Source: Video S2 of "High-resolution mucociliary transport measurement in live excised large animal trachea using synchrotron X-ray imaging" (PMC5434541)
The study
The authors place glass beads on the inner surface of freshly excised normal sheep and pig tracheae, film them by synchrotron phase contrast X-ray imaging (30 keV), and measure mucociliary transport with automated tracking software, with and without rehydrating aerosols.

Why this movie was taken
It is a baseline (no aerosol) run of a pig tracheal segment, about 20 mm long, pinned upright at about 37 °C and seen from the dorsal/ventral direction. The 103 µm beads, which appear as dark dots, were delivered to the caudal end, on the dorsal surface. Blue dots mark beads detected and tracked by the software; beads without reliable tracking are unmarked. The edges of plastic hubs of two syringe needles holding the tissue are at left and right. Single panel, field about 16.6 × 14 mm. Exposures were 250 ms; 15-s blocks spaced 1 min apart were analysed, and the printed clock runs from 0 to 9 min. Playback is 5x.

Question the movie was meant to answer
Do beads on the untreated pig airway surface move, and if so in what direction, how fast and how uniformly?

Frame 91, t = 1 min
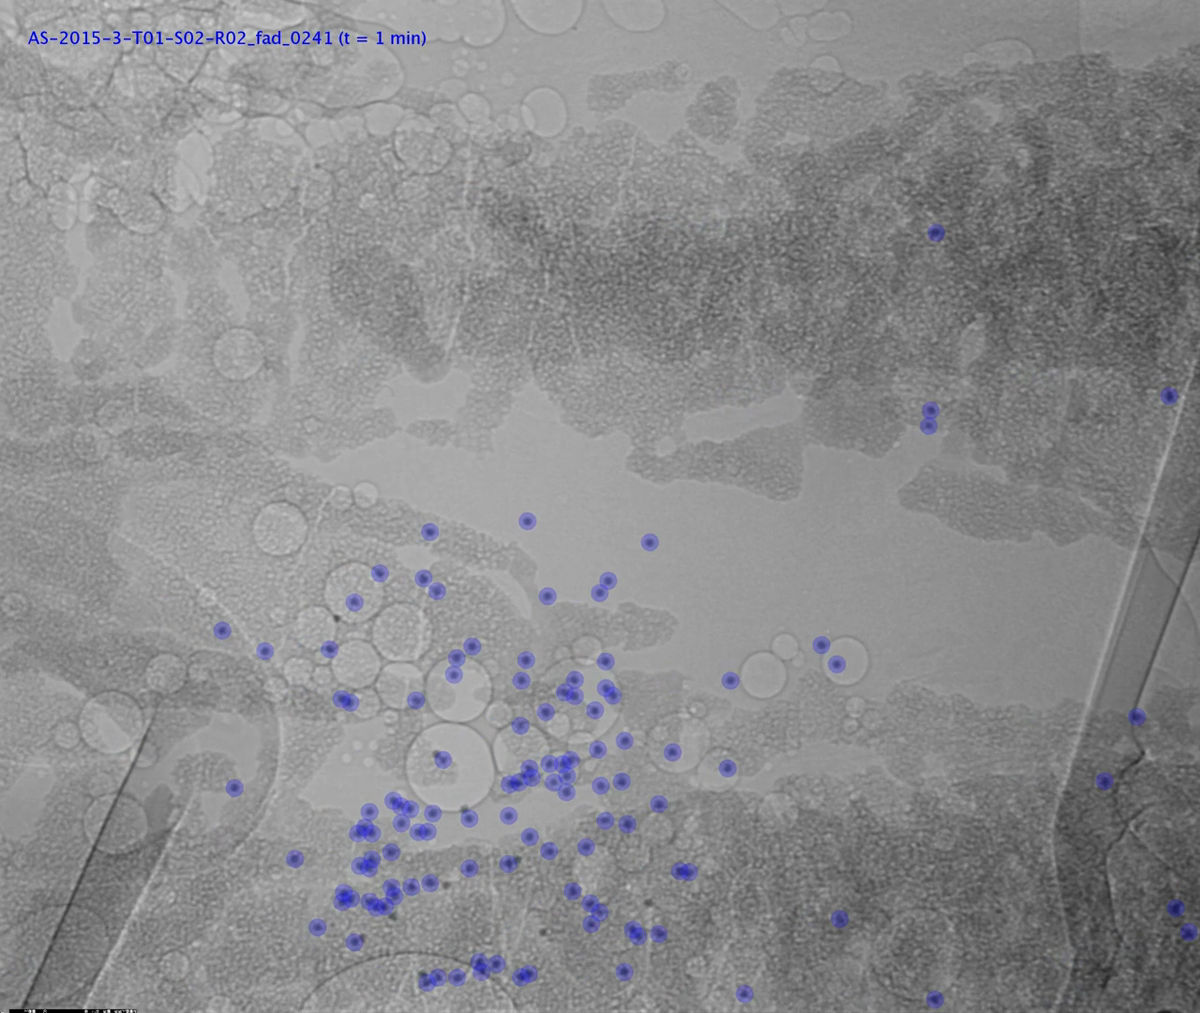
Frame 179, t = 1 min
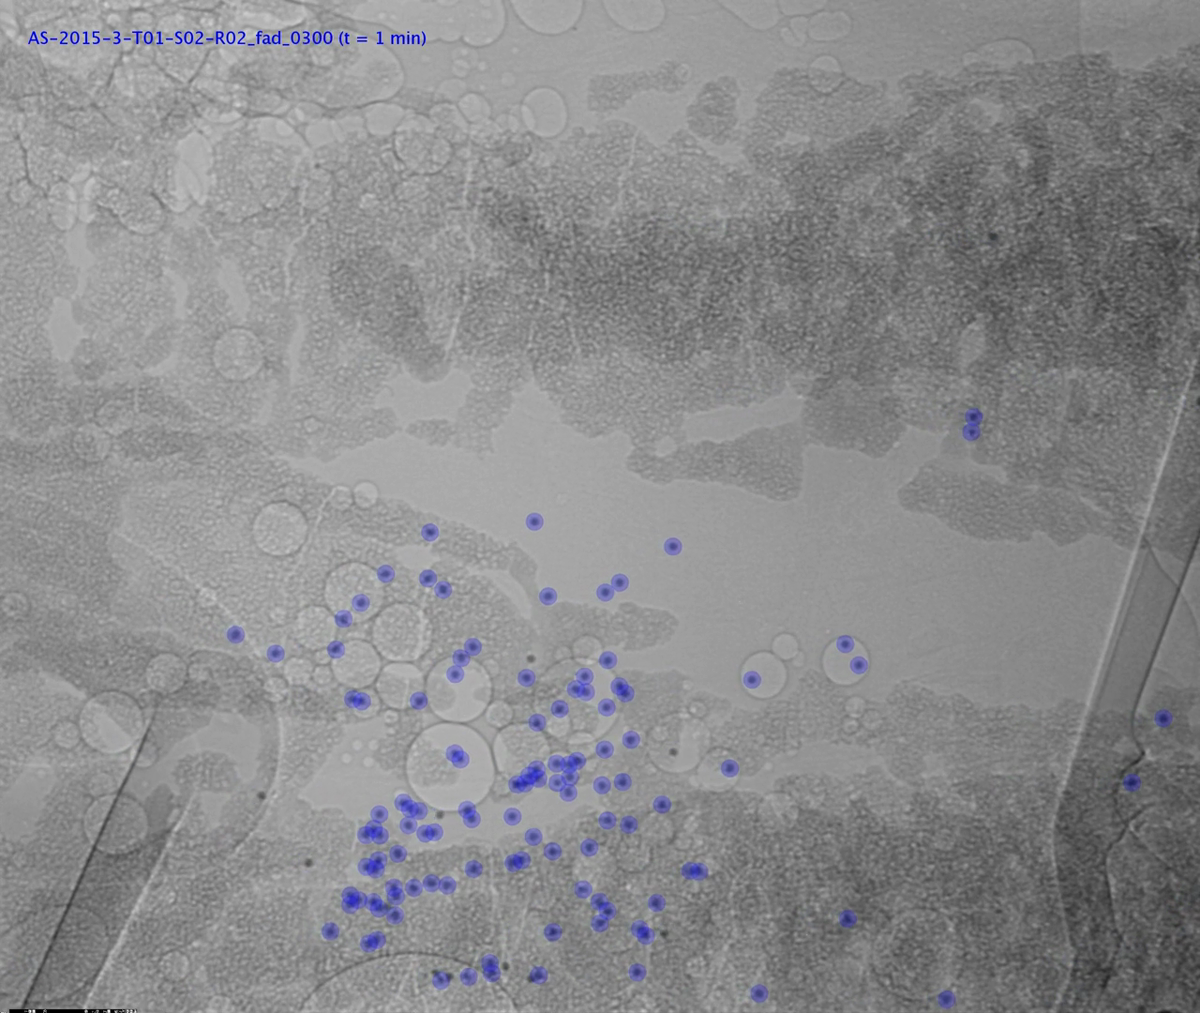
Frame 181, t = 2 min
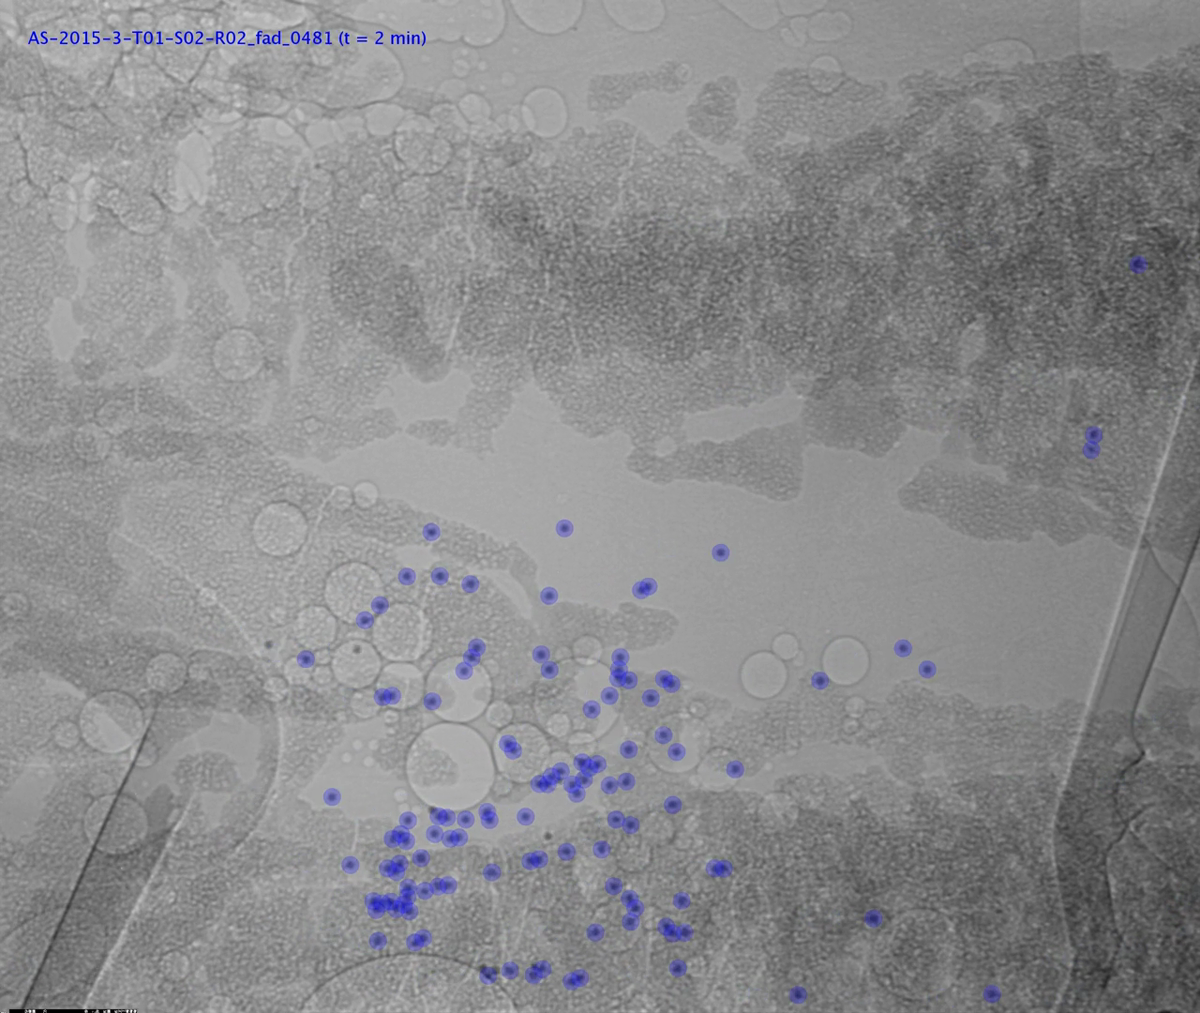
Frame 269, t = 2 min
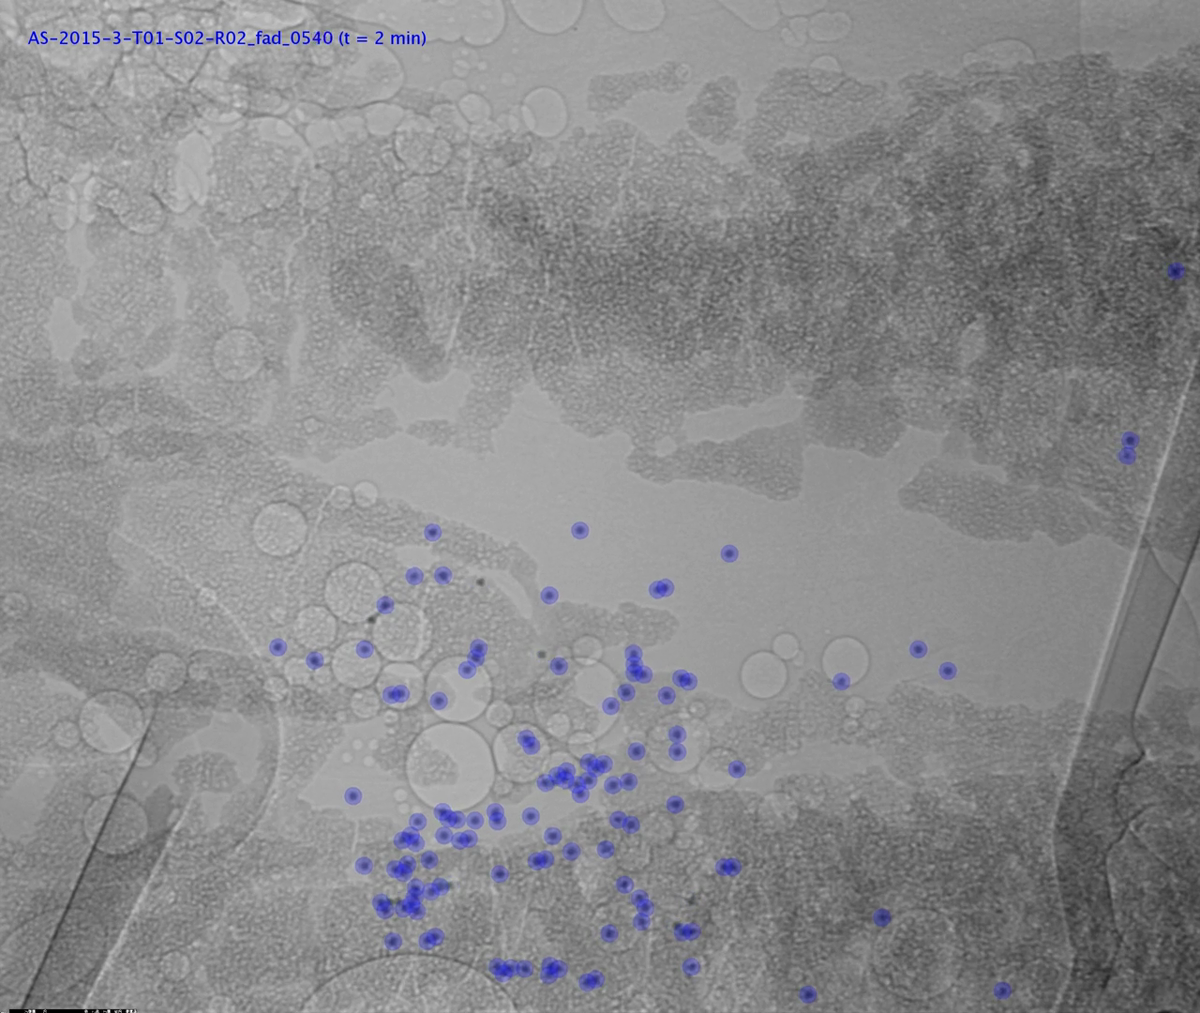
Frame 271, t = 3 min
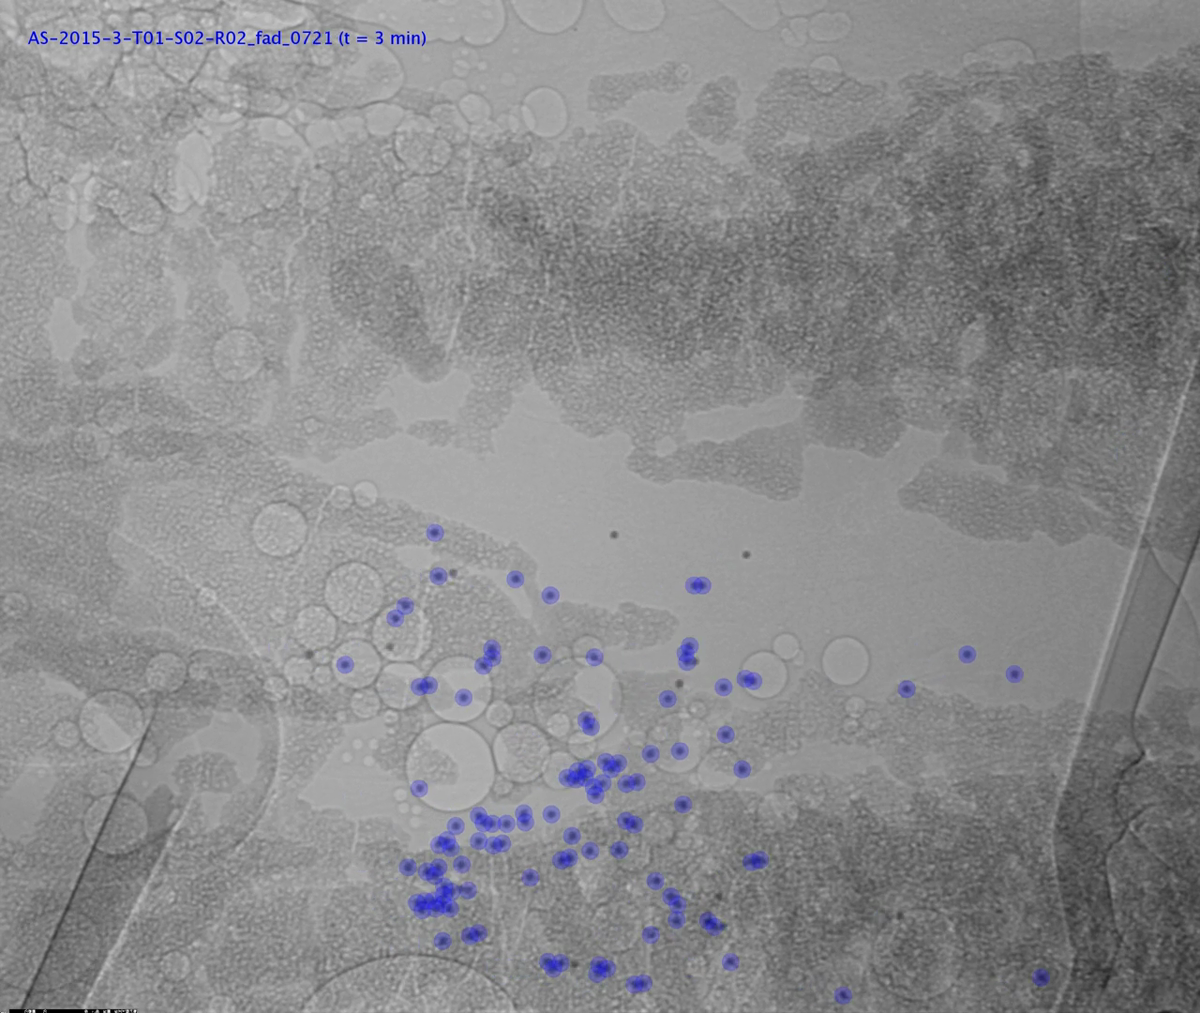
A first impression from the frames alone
The mucus gathers a scattered load into narrow bands lying across the airway. Seen: by my earlier measurements the swarm shortens along the airway from nearly 6 mm to about 0.7 mm, but narrows across it only from about 1.8 to 1.2 mm. Its rear runs at 0.8-1.0 mm/min while its front makes 0.3-0.5, and almost no beads are left behind the rear edge. The rear also crosses ground where front beads had crept at 0.1-0.25 mm/min in the first three minutes, so permanently weak cilia under the front cannot be the whole cause. Inference: a moving mucus sheet or transverse strand sweeps up weakly held beads, or mucus piles up against resistance ahead. Such compaction would turn dispersed particles into a few dense boluses before they leave the segment, which a mean bead speed does not report.

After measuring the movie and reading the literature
Scattered beads bunch while crossing pig windpipe
In one cut piece of pig windpipe, part of a scattered patch of glass beads is squeezed over nine minutes into narrow bands because beads at the back move faster than those in front, but the beads travel around the tube, so the bands lie along the windpipe and not across it, and whether mucus does the gathering was not tested.

What cannot be decided comes first: the movie has no mucus label, no mucus-free control and no repeat of this segment, so the cause of the bunching is untested.

The bunching itself is real. With cranial up in this view, pig beads cross the image by moving around the tube. The bands therefore lie parallel to the airway axis, at right angles to bead motion; the first reader's axis is turned by 90 degrees.

I removed the blue overlay, re-detected beads and tracked them. Thirty beads that end in the main band closed from 4.9 to 1.2 mm along the motion while staying 1.1-1.3 mm across it. The fall from 6 to 0.7 mm mixes the whole swarm with its late core. Pair rates that need no linking across gaps show contraction in 6 of 10 blocks, and almost none across the motion. The upper beads do the opposite and spread. Almost nothing is left behind in the lower field.

Most lower beads begin slow. On the same ground later beads were faster for 57 of 59 lower-field beads but only 21 of 44 upper ones. A permanently slow patch alone therefore fails, and so does a field-wide warming ramp. But slower ground ahead combined with a local speed-up explains the speeds as well as a travelling release in one strip (R2 0.74 against 0.745) and much better in the next. Start order followed position in only one strip of 28 beads. Only 1 of 40 lower beads started abruptly, which speaks against one sharp strand sweeping them up.

I slightly favour a deformable mucus network squeezed against slower mucus ahead (45%), because distant beads converge smoothly and neighbours move together. Bead-by-bead capture or local ciliary recovery over slower ground is nearly as likely (40%).

Neither other movie repeats the transverse banding: the sheep run shows weak late contraction and the carina none.

The source paper already names clumping, strings and circumferential motion without measuring compaction. The nearest paper describes 102 µm particles in pig trachea that stay still until strands capture them; others describe threads gathering particles and strands modelled as turning orthogonal to flow. What is left as new is the size and one-directionality of the compaction in a single run. Filming stained mucus with beads, then breaking strands, would decide the cause.

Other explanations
Locally slower ground ahead plus a local speed-up in time, without a gathering mucus sheet (beads wetting or captured one by one, ciliary recovery): 40%. FOR: additive position-plus-time fit 0.74 and 0.70 in the two main strips; x 10.8-12.2 mm at y 11.9-12.8 mm stays near 0.35-0.5 mm/min at most times. AGAINST: needs the ramp to be confined to the lower field; neighbours start smoothly together.
Fixed slow zone alone: 7%. Position alone fails in strip y 780-860 (R2 -0.08) but explains 0.38 at y 860-925; 57 of 59 beads speak against it as sole cause.
Foreshortening on the curved wall: 3%. Upper beads reach the right field edge and spread; for a tube up to 20 mm wide reaching that edge the effect at x=11.5 mm is at most about 13% (inference).
Beads on opposite walls: 3%. All move the same way and close neighbours match in speed.
Tracking or overlay artefact: 2%. Within-block rates need no gap links; raw frames show the clusters.

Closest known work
PMC13345036 (opened at passages; nearest in behaviour): newborn pig trachea, 102 µm particles static until captured by mucus strands, lag, then move with them. Differs: optical chip, 2 mm field chosen without aggregation; no patch-scale compaction in the passages read.
PMC5434541 (source, opened): clumping, strings, circumferential motion named, not measured as compaction.
PMC8620232 (opened at passages): mucus threads gather into assemblies collecting particles in pig trachea; beads move in rows. Differs: 40 nm beads and charcoal, stained mucus.
PMC10661087 (opened at passages): model of bundled strands turning orthogonal to flow; cites a network collecting 350 µm disks. Same orientation relative to motion; differs: cephalic flow, simulation.
PMC5596833 (opened at passages): piglet bundles 0.34 mm/min gathering into thicker bundles; dorsal charcoal moved cephalad and laterally.
PMC9060506 (abstract only): elastic strands and recoil in CF pigs; recoil not looked for here.
Left as new: the measured size and one-directionality of the compaction, in one run.

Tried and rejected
Rejected my own first reading, a compression wave releasing beads in order across the patch: order held in 1 strip (28 beads), failed in y 860-925 (12) and in the upper field (15), and was weak or unresolved in small strips (7 and 10 beads); a position-plus-time model fits equally well or better. Looked for a moving mucus edge: none seen, though thin mucus may be invisible at this contrast. Tested fixed speed map, curvature, opposite walls, drift and hidden static beads. Order preservation (rho 0.95-0.98) is partly favoured by the linker. Block 0 has a flat-field artefact. Detection loses overlapping beads after minute 7 (110 to 75), so late widths are less certain. Failed scripts: checks and part of 38, redone in 28 and 40.

